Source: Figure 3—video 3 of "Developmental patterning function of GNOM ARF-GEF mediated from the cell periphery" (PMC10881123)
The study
The authors examine where in Arabidopsis thaliana cells GNOM (GN), a regulator of ARF small GTPases needed for developmental patterning, is located and acts, and compare it with its close homologue GNL1.

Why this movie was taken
Earlier work had linked GN at the plasma membrane to clathrin-mediated endocytosis, and the authors re-examined this. Seedling root epidermis (early elongation zone) of a double marker line is filmed by TIRF microscopy, which shows the plasma membrane and the cytosol just beneath it. The line expresses GN-GFP from the GN promoter and CLC-mKO (clathrin light chain, part of the clathrin coat) from the 35S promoter. No drug treatment is mentioned for this movie. This is a single panel with both channels merged: green should be GN-GFP and magenta CLC-mKO, although the caption does not state the colours. The channels were exposed one after the other, 200 ms each; time lapses were taken at 1 s intervals. The printed clock runs from 00:01 to 01:40 (min:s). Scale bar 2 µm.

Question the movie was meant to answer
How do the GN and clathrin signals near the cell surface relate to each other in position and over time?

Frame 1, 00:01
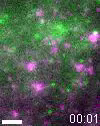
GNOM is an ARF-GEF: it makes ARF GTPases swap GDP for GTP, so they bind membrane and recruit vesicle-forming machinery. In root epidermal cells it is known from the Golgi apparatus and from sites at the cell surface. Clathrin, reported here by CLC-mKO, coats endocytic pits at the plasma membrane and also buds vesicles at the trans-Golgi network (TGN), which in plants can leave the Golgi and drift as a separate body (PMC7997971). If GNOM acts within endocytic pits, the two proteins should share spots and appear and leave together; if not, GNOM spots should keep their own positions and timing.

At this moment the two proteins mark mostly separate structures in the cell cortex. CLC-mKO is concentrated in several bodies about 1 µm across, too large for single pits and so probably TGN lying close beneath the membrane; the fainter, smaller foci could be pits. GN-GFP forms ten or more compact puncta about 0.4 µm across, most of them dim and without obvious clathrin, plus broad hazy patches that are probably cytosolic protein or Golgi slightly deeper in the cell. The clearest contact is a GN punctum at the edge of one bright clathrin body, perhaps a Golgi–TGN contact or chance proximity. One frame cannot reveal lifetimes or recruitment order.

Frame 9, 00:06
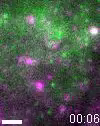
Clathrin-bearing bodies are being moved around the cortex while compact GN-GFP puncta stay put, so the two proteins follow different timing. Two neighbouring large CLC-mKO bodies disappear within about 2 s. Another shifts roughly half a micrometre and is joined by a smaller clathrin focus. This fits TGN being carried along actin and dropping out of the thin illuminated layer, rather than coats disassembling. Meanwhile the two lower GN puncta hold position for all 5 s without gaining a clathrin spot, suggesting attachment at or near the plasma membrane; a third is lost within 2 s. New small clathrin foci, possibly pits or small TGN fragments, appear nearby without coinciding with them.

The bright clathrin body with GN at its edge now overlaps that GN signal almost fully, but only clathrin has moved: the body slides about 0.7 µm onto a GN punctum that keeps its place. A TGN stacking over a separate, anchored GNOM site explains this more simply than a Golgi–TGN pair turning, although one pass cannot exclude a looser association.

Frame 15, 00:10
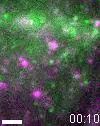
The brightest GN–clathrin overlap comes apart, showing that the two proteins sit on separable structures. GN-GFP and CLC-mKO overlap until 00:07, lie side by side at 00:08, and are about 0.8 µm apart by 00:10. Clathrin has slid on along its path while the GN punctum remains where it was at 00:01. This argues against a shared coat and fits a TGN crossing an anchored GNOM site better than a Golgi–TGN pair loosening.

The lower large clathrin body, probably TGN, travels nearly 1 µm by 00:08, then almost stops, the move-and-pause behaviour expected of actin-based transport. The two lower GN puncta persist nearby, dimmer or only slightly shifted. A GN punctum near the cell's right flank, dim since the start, brightens by 00:07 without moving. A small clathrin focus comes and goes at one place about 0.5 µm from it, beside rather than on it, and may be a neighbouring pit.

Two small lower clathrin foci vanish within seconds. Plant endocytic pits commonly last tens of seconds, so these were more likely moving TGN fragments or vesicles, although late-stage pits remain possible.

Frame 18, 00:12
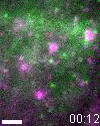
Clathrin-bearing bodies keep entering and leaving the cortex within a second or two, while several small GN-GFP puncta outlast them. A clathrin body about 1 µm across is bright near the upper right flank at 00:12, where no comparably bright body was present one second earlier. That is probably a TGN carried in from the side or from deeper cytoplasm, since its size and sudden arrival do not suit an assembling endocytic pit. GN signal borders its lower edge without filling it, which could be an adjoining Golgi or chance proximity. Meanwhile the left clathrin body dims and shifts by about 0.4 µm, consistent with drifting out of the thin illuminated layer.

The right-flank GN punctum stays put with a small clathrin focus about 0.5 µm away, and the two lower puncta keep their positions despite fluctuating brightness. A pale central punctum also persists at the same site; it may contain both proteins, so a minority of shared sites remains possible.

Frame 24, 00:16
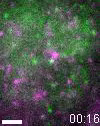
Large clathrin-bearing bodies continue to travel through the cortex while compact GN-GFP puncta stay in place, most tellingly where the two meet. The body near the upper right flank moves about 0.8 µm in one second and is gone by 00:14, yet the GN punctum at its lower edge at 00:13 remains there through 00:16. This is the same GN site that an earlier clathrin body crossed at 00:06, so it depends on neither body; a Golgi brought along and left behind by this TGN is unlikely.

The central clathrin body shifts about 0.7 µm to abut the pale punctum, which does not move. At 00:15 a clathrin-bearing arm joins it to a second patch and is lost by 00:16: perhaps a TGN stretching or shedding a fragment, or two bodies overlapping. The left body, which I suggested was drifting out of the illuminated layer, instead brightens at 00:13 and travels on before slowing.

The two lower GN puncta and the right-flank one keep their sites, flickering in brightness. Another, left of centre, which had been faint at the same place, becomes plain by 00:15 without obvious clathrin.

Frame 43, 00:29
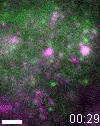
GNOM now shows its own timing clearly: compact GN-GFP puncta (the two lower ones, the right-flank one, the one left of centre, the pale central one and several in the upper cortex) hold their sites for about 13 s, flickering, while clathrin-bearing bodies come and go. The lasting sites suggest attachment at or near the plasma membrane, and the flicker could be GNOM exchange or noise.

The pale central punctum looks mostly GN once the neighbouring clathrin body moves off it, so my suggestion of a shared site there weakens. That body shifts about 0.6 µm by 00:18, then only jitters, probably a TGN paused in the cortex. The lower clathrin body wanders until 00:27, then several smaller foci lie there by 00:29, which could be TGN fragmentation or a change in depth.

On the right, a clathrin body builds up between 00:25 and 00:29, about 1 µm from a fixed GN punctum. A second, broader GN patch appears beneath the body itself at 00:28 and brightens at 00:29. This body therefore carries or overlies GNOM, as a TGN still attached to its Golgi would.

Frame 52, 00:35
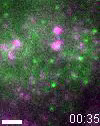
GNOM sites outlast the clathrin-bearing body beside them, but one GN signal leaves with it. The large right-hand body is gone within a second of 00:29, and the GN patch beneath it has gone from that place too by 00:30, as expected if a Golgi-associated TGN moved off or sank as a unit. The fixed GN punctum above it remains at 00:31, then fades and is faintly visible at the same place at 00:35. A second fixed punctum below also stays and brightens after clathrin leaves. A small clathrin focus near the upper punctum, but about 0.6 µm from it, keeps its place through most of the interval, perhaps a pit.

The central clathrin body resumes moving by 00:33, shifting about 0.6 µm. A second body adjoins it at 00:34, then lies about 1.6 µm away, centre to centre, at 00:35. The first does not shrink, so a passing TGN seems likelier than fission.

The five puncta tracked from the start of the interval still occupy their sites, including the central one now clear of clathrin. From 00:33, GN puncta in the upper cortex become easier to see at places where they were already faintly present, so a change in brightness or depth is likelier than new recruitment.

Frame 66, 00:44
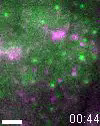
Large clathrin-bearing bodies, probably TGN, gather and regroup while GNOM sites stay fixed. The two central bodies remain 1.6–2.1 µm apart until 00:41, then meet by 00:43 as one elongated body that shortens by 00:44. That could be TGN clustering, fusion or overlap in depth. My earlier idea of a TGN simply passing by looks weaker, since the second body lingered and came back. On the left, several bodies crowd together at 00:36, look like one compact body at 00:39, then give a dimmer, spread-out signal.

A small clathrin focus right of centre builds up from 00:35, brightens until 00:40 and holds its site to 00:44, making it a good endocytic-pit candidate. A dim GN-GFP spot sits at almost the same place at 00:35–00:36, then fades to near background as clathrin brightens. GNOM may have been there when the coat began, but it did not stay with it; chance is possible. Another steady clathrin focus, just beside the two bodies, persists from before 00:35 with no GN punctum.

At the right-flank GN punctum, clathrin flashes up for a single second at 00:37, too brief for a pit and probably a passing vesicle. The five tracked GN puncta keep their sites, though the central one is faint at 00:44. The upper-cortex puncta persist too.

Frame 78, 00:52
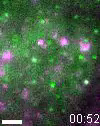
Most GNOM sites still keep their positions without clathrin, but one now carries both proteins. The right-flank GN-GFP punctum, low on that side and the same one tracked since the first seconds, was dim at 00:44. It brightens at 00:49, and from 00:51 CLC-mKO lies on it, strongest at 00:52, without any movement. Clathrin seems to join an existing GN site, perhaps at an endocytic pit, though a small vesicle or TGN fragment stopping there is equally possible. The left-of-centre punctum turns only slightly paler.

The large right-hand overlap looks different: a clathrin body about 1 µm across, probably TGN, covers a GN punctum at 00:51, then lies mostly below it at 00:52. That punctum is close to where one sat at 00:44, favouring TGN passing over it.

The central clathrin body compacts by 00:47, then drifts, while a smaller one builds up to its left from 00:48; shedding is possible but unproven. The earlier pit candidate is lost from its site within a second of 00:44, the abrupt end expected when a vesicle is released, though a dimmer focus about 0.6 µm away at 00:45 could be the same structure moving. The central GN punctum brightens around 00:45, then nearly vanishes.

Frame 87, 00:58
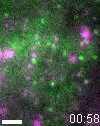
GNOM and clathrin continue to share the low right-flank site, but elsewhere clathrin-bearing bodies come and go around lasting GNOM puncta. The shared site holds position through 00:58 with a dimmer, steady clathrin signal, so a briefly stopping vesicle, which I thought equally possible, is less likely than an attached site, perhaps a pit. Its dimming at 00:58 could be the start of release or just flicker.

The large right-hand clathrin body sweeps over the GN punctum higher on that flank again at 00:53–00:54 and then moves off it, leaving the punctum in place. The small clathrin body left of the centre shifts about 0.8 µm by 00:54, pauses, then jumps again to abut the left-of-centre GN punctum at 00:58. The punctum has not moved, so this looks like a small TGN or fragment arriving beside an existing GN site, not clathrin assembling on it.

The central clathrin body elongates at 00:54 and fades over about 4 s, consistent with a TGN tilting, sinking or fragmenting. A dim clathrin body also appears at 00:58 about 0.8 µm from another bright GN punctum on the right, midway between those two flank sites, which has shone steadily through the interval without it.

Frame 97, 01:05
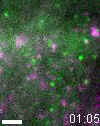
GNOM sites stay anchored while clathrin-bearing bodies pass over or beside them. At the left-of-centre GN punctum, the adjoining small clathrin body closes in and overlaps it almost fully at 01:00, but by 01:03 the punctum is mostly GN again, with clathrin only beside it. That brief overlap supports a small TGN or vesicle passing rather than a coat assembling.

On the right flank, a clathrin body apparently travels about 1.5 µm in 2 s past the middle GN punctum. A much brighter body is there at 01:02, lies near the highest of these GN sites by 01:03 and is gone by 01:05; it may be the same TGN returning or a second one. Neither site moves, though the upper one looks pale, so some clathrin may remain there. The large upper right body slides about 0.6 µm outward by 01:02 and parks against a GN punctum at the cell's edge that has held its place since the start. A left-hand clathrin body also separates from its neighbour, showing that TGN clusters can come apart.

The shared low right-flank site persists through 01:05, so its earlier dimming was flicker, not joint release. The two lower GN puncta still occupy their sites after about a minute, longer than the roughly 42 s of a productive endocytic event in roots (PMC11361644), although turnover of individual GNOM molecules remains unseen.

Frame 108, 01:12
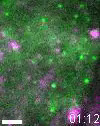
GNOM outlasts clathrin at the low right-flank site that carried both proteins. This punctum is still pale at 01:05, mostly GN-GFP by 01:07, and a bright, unmoved GN spot with no obvious clathrin at 01:12. CLC-mKO therefore stayed roughly 15 s and left within about 2 s. A pit formed and released at or next to a GN site would fit, as would a small TGN fragment detaching; either way, GN does not leave with the coat here. The pale site higher on the flank loses its clathrin by 01:07 and dims in GN to about half, but a weak GN punctum stays there, so this is not clear joint departure.

The large clathrin body at the upper right edge stays parked for the whole interval against a fixed GN punctum, their centres roughly 0.3–0.4 µm apart. This is the longest contact seen so far, yet the two remain side by side, so a docked TGN beside a GNOM site, or chance, fits better than a common coat.

The left clathrin body brightens by 01:06, then drifts about 1.2 µm and comes to lie over another fixed GN punctum. Another large clathrin body enters the lower cortex by 01:11 and shifts nearly 1 µm in a second, probably a transported TGN. The two lower GN puncta stay put.

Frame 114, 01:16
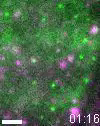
Clathrin-bearing bodies regroup over these 4 s while GNOM sites stay anchored. The diffuse central clathrin signal fades, and by 01:16 two compact bodies lie side by side toward the right flank, about 1 µm short of a GN punctum that does not move. No continuous path joins the old signal to the new bodies, so TGN rising into the cortex is at least as likely as transport and fragmentation. At the upper right edge, the large clathrin body remains parked beside its fixed GN punctum.

On the left, a compact clathrin focus emerges within the fading large body at 01:15 and another lies over 1 µm away a second later, perhaps a TGN-derived fragment or a separate small body. At the left-of-centre GN punctum, weak CLC-mKO is present from about 01:13 and strengthens by 01:16, leaving a brighter, nearly white punctum. Clathrin building up in place at an anchored GNOM site makes this a second possible shared site, though diffuse patches pass close by.

Conversely, a small clathrin focus near the centre holds its position from 01:12 to 01:16 without a compact GN punctum, making it a good endocytic-pit candidate. The two lower GN puncta persist without clathrin.

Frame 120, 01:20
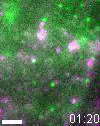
GNOM and clathrin now share the left-of-centre site more convincingly. The punctum stays pale and fixed through 01:20, and its CLC-mKO continues to rise while clathrin patches come and go beside it, so a patch merely passing over explains the overlap less well. Clathrin recruited at an anchored GNOM site, perhaps a pit, is plausible. Conversely, the small central clathrin focus has held its place since 01:12, with flickering brightness and no compact GN punctum, strengthening it as a pit candidate without stable GNOM.

Larger clathrin bodies remain mobile. The one that had been parked at the upper right edge for about 15 s is gone by 01:17, while the GN punctum beside it remains, so even this long contact ends with clathrin leaving alone. The central body travels about 1.5 µm in 3 s, with hazy GN signal beneath and beside it. Another arrives higher in the cortex by 01:17 and appears to move over 1 µm in a second. Clathrin then stretches below a GN punctum already present there, consistent with TGN meeting a GNOM site.

A broad GN-rich patch without matching clathrin brightens at the upper left, probably Golgi or cytosol nearing the membrane. The two lower GN puncta persist.

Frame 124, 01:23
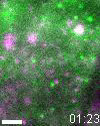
GNOM again outlasts clathrin at an anchored site. At the left-of-centre punctum, CLC-mKO is still strong at 01:21 but gone by 01:22, while GN-GFP stays without moving. Clathrin therefore built up over about 9 s and left within one, the slow rise and abrupt loss expected of a coat that is released, though a clathrin-bearing vesicle stopping beside GNOM could look similar. Beside the upper of the two lower GN puncta, a small clathrin focus that has held its place since about 01:18 sharpens but stays about 0.4 µm away, perhaps a neighbouring pit. The central pit candidate fades at 01:22 and is gone by 01:23, roughly 12 s after it appeared, with no compact GN punctum marking its loss.

The right-hand clathrin body, probably TGN, travels about 1.3 µm by 01:22 and another 0.7 µm by 01:23. Strong GN signal lies on it at 01:22, and both signals then shift together, which favours an associated Golgi–TGN pair, though near-saturated signal limits this reading. Left of it, an elongated clathrin body separates into two by 01:22: fission or two overlapping TGN parting. Another brightens farther left.

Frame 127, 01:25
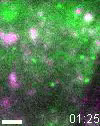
GNOM and clathrin keep travelling together on the large right-hand body, while GNOM sites elsewhere stay fixed. The body moves about 0.5 µm in the first second and nearly 0.9 µm in the next, remaining strong in both channels. That strengthens an associated Golgi–TGN pair on actin, though its near-saturated signal cannot separate the two membranes. By 01:25 it covers a GN punctum that had not moved through 01:24, so some of the final overlap comes from that site.

The small clathrin focus beside the upper of the two lower GN puncta is nearly gone by 01:24, yet the punctum persists. A neighbouring pit or vesicle therefore leaves without taking GNOM along. The left-of-centre punctum and the middle one on the right flank stay mostly GN. The formerly shared low right-flank site brightens without moving; a small clathrin focus seen about 0.6 µm from it since about 01:19 stays beside it, possibly a neighbouring pit.

On the lower left, a compact clathrin body appears by 01:24 and elongates by 01:25, probably a TGN entering the cortex or meeting another.

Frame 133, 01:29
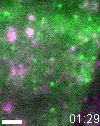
An anchored GNOM site is unmasked as the large right-hand clathrin body moves off it. The body, probably TGN, travels about 0.5 µm per second toward the cell's upper right, slows by 01:28, and is only a dim, spread patch at 01:29. A GN-GFP punctum is visible at the vacated position at 01:28 and 01:29. Part of the strong overlap at 01:25 therefore came from this site, although the body still carries some GN signal as it leaves.

On the lower left, the elongated clathrin body turns from upright to nearly sideways, then resolves into two dim foci about 0.8 µm apart at 01:29: fission, or two adjoining TGN parting while sinking. Below it, a clathrin body is lost by 01:26 and one appears close by at 01:29, consistent with movement in depth.

The two lower GN puncta, the middle right-flank one and the formerly shared low right-flank one keep their sites; the left-of-centre one flickers.

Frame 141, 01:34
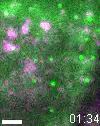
Clathrin-bearing bodies, probably TGN, gather in the upper left cortex while GNOM sites stay anchored. One body appears at 01:30, brightens and travels about 2 µm toward the upper cortex by 01:34. Farther left, a dim clathrin patch becomes a bright body within a second at 01:32, then moves about 0.7 µm toward a nearly stationary neighbour, as a TGN rising into the illuminated layer would. Between them, a small clathrin focus joins a larger body by 01:31. The pair looks compact at 01:33 and elongated again at 01:34, favouring reversible association over complete fusion.

Near the upper right flank, another clathrin body moves about 0.8 µm to lie against the GN punctum unmasked earlier, which brightens as clathrin dims. The GN site was already visible at 01:29, so this looks like TGN meeting it; a paired Golgi is possible.

The two dim clathrin foci at lower left give way to one diffuse body by 01:34. The two lower GN puncta, the middle right-flank one and the formerly shared low right-flank one persist.

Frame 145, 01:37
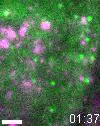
GNOM sites again stay put while clathrin-bearing bodies, probably TGN, sweep across them. The diffuse lower-left body moves up over the left-of-centre GN-GFP punctum at 01:35–01:36, making it look shared. By 01:37 the clathrin has moved on about 1.2 µm, leaving the punctum where it was at 01:34, with only faint CLC-mKO nearby. Such overlap, lasting about 2 s, is crossing, not a coat assembling on GNOM.

Near the upper right flank, the clathrin body overlaps the fixed GN punctum at 01:35, then lies about 0.5 µm to its side by 01:37. This change of side, with GNOM unmoved, weakens the paired-Golgi reading. Lower on this flank, the small clathrin focus about 0.5 µm from the formerly shared site sharpens without merging. It has held its place since about 01:19, which makes it a good candidate for a neighbouring pit.

In the upper left cluster, a small clathrin focus resolves from the lower body at 01:36, then dims: a shed fragment or a separate TGN sinking. The two lower GN puncta persist; the central one fades.

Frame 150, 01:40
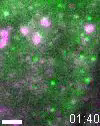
GNOM sites and clathrin-bearing bodies end the movie as they began, mostly on separate schedules. Near the upper right flank, the clathrin body slides about 1 µm past the fixed GN-GFP punctum, mostly by 01:39, and grows brighter. The punctum neither follows nor vanishes, further evidence for a passing TGN rather than a paired Golgi.

In the upper left cluster, the dim clathrin body brightens at 01:38 and moves about 1 µm toward the upper cortex, probably a TGN rising toward the membrane. Its elongated neighbour becomes compact by 01:40 as a dim extension is lost. Two bodies farther left come to look like one; fusion is unproven.

The small clathrin focus beside the formerly shared site is lost within a second of 01:38, after about 20 s at one place, while GNOM half a micrometre away stays. That long stay and abrupt end strengthen my pit suggestion, and this pit candidate leaves without GNOM.

The two lower GN puncta, the low right-flank one and several in the upper cortex have kept their sites throughout the 100 s. This supports long-lived GNOM sites largely independent of clathrin, with a few brief overlaps, though GNOM's function there is not tested.

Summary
GNOM, which activates ARF GTPases, sits in small, anchored sites about 0.4 µm across at or near the plasma membrane of this root epidermal cell. Clathrin is most conspicuous in mobile bodies about 1 µm across, probably TGN carried along actin just beneath the membrane; CLC2-mKO labels such bodies, about 0.5 µm and larger than pits, in the same tissue (PMC7997971). About a dozen GN-GFP sites, including the two lower puncta, occupy the same places in the first and last 10 s, flickering. That exceeds the roughly 42 s of productive endocytic events in roots (PMC11361644). CLC-mKO bodies move up to about 1–2 µm within seconds, pause, group, separate and drop out of the illuminated layer.

Where they meet, GNOM usually stays as clathrin moves on (00:06–00:10, 00:13–00:16, 01:35–01:37), even after one body parked beside a GNOM site from 01:02 to 01:16. Clathrin shares the low right-flank site from about 00:51 to 01:05 and the left-of-centre site from about 01:13 to 01:21, and GNOM outlasts it both times. Two bodies carried GN signal of their own, at 00:28–00:29 and 01:22–01:25, perhaps Golgi–TGN pairs.

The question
GNOM and clathrin mostly occupy different positions and keep different times near the surface, so GNOM does not behave like a regular component of clathrin coats. Clathrin lies within about 0.25 µm of the brighter GN puncta in about 7% of observations, against about 6% when the two channels are compared at shifted times: their timing is hardly linked. Some 60 small clathrin foci stay in place for 8 s or more (half of them 10 s or longer), far more than chance linking gives, so pit candidates are common. About one in six lies on or near a GN punctum, no more than when GN is taken from other times. Examples without GN on them are the central focus (01:12–01:22) and the one beside the low right-flank site (about 01:19–01:38). One focus (00:35–00:44) had a dim GN spot only at its start. Pit identity is not proven without an adaptor marker, and one cell cannot exclude an indirect role in endocytosis.

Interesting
1. GNOM sites persist while flickering. A stable scaffold may hold exchanging GNOM molecules. I am confident of the persistence, unsure of exchange. FRAP or single-molecule tracking of GN-GFP would measure turnover, and marking membrane contact sites or cell-wall attachments could identify the anchor.

2. Clathrin stays at two GNOM sites for about 9 and 15 s and leaves first, within 1–2 s; at the left-of-centre site it rises steadily before the abrupt loss. This might be a short-lived pit, a docked vesicle or coincidence; my confidence in any one is low. Faster imaging with the adaptor subunit TPLATE and a TGN marker would distinguish them.

3. More GNOM puncta are bright at 01:40 than at 00:01, but most sites were already there, dimmer. One on the right flank becomes clear only from about 00:32. The GN haze also brightens after about 01:17, so a slight change in depth is a likely contributor. I am confident of the brightening, not of its cause. A constant plasma-membrane marker and focus lock would test this, and BFA, which inhibits GNOM, would show whether the sites depend on its activity.

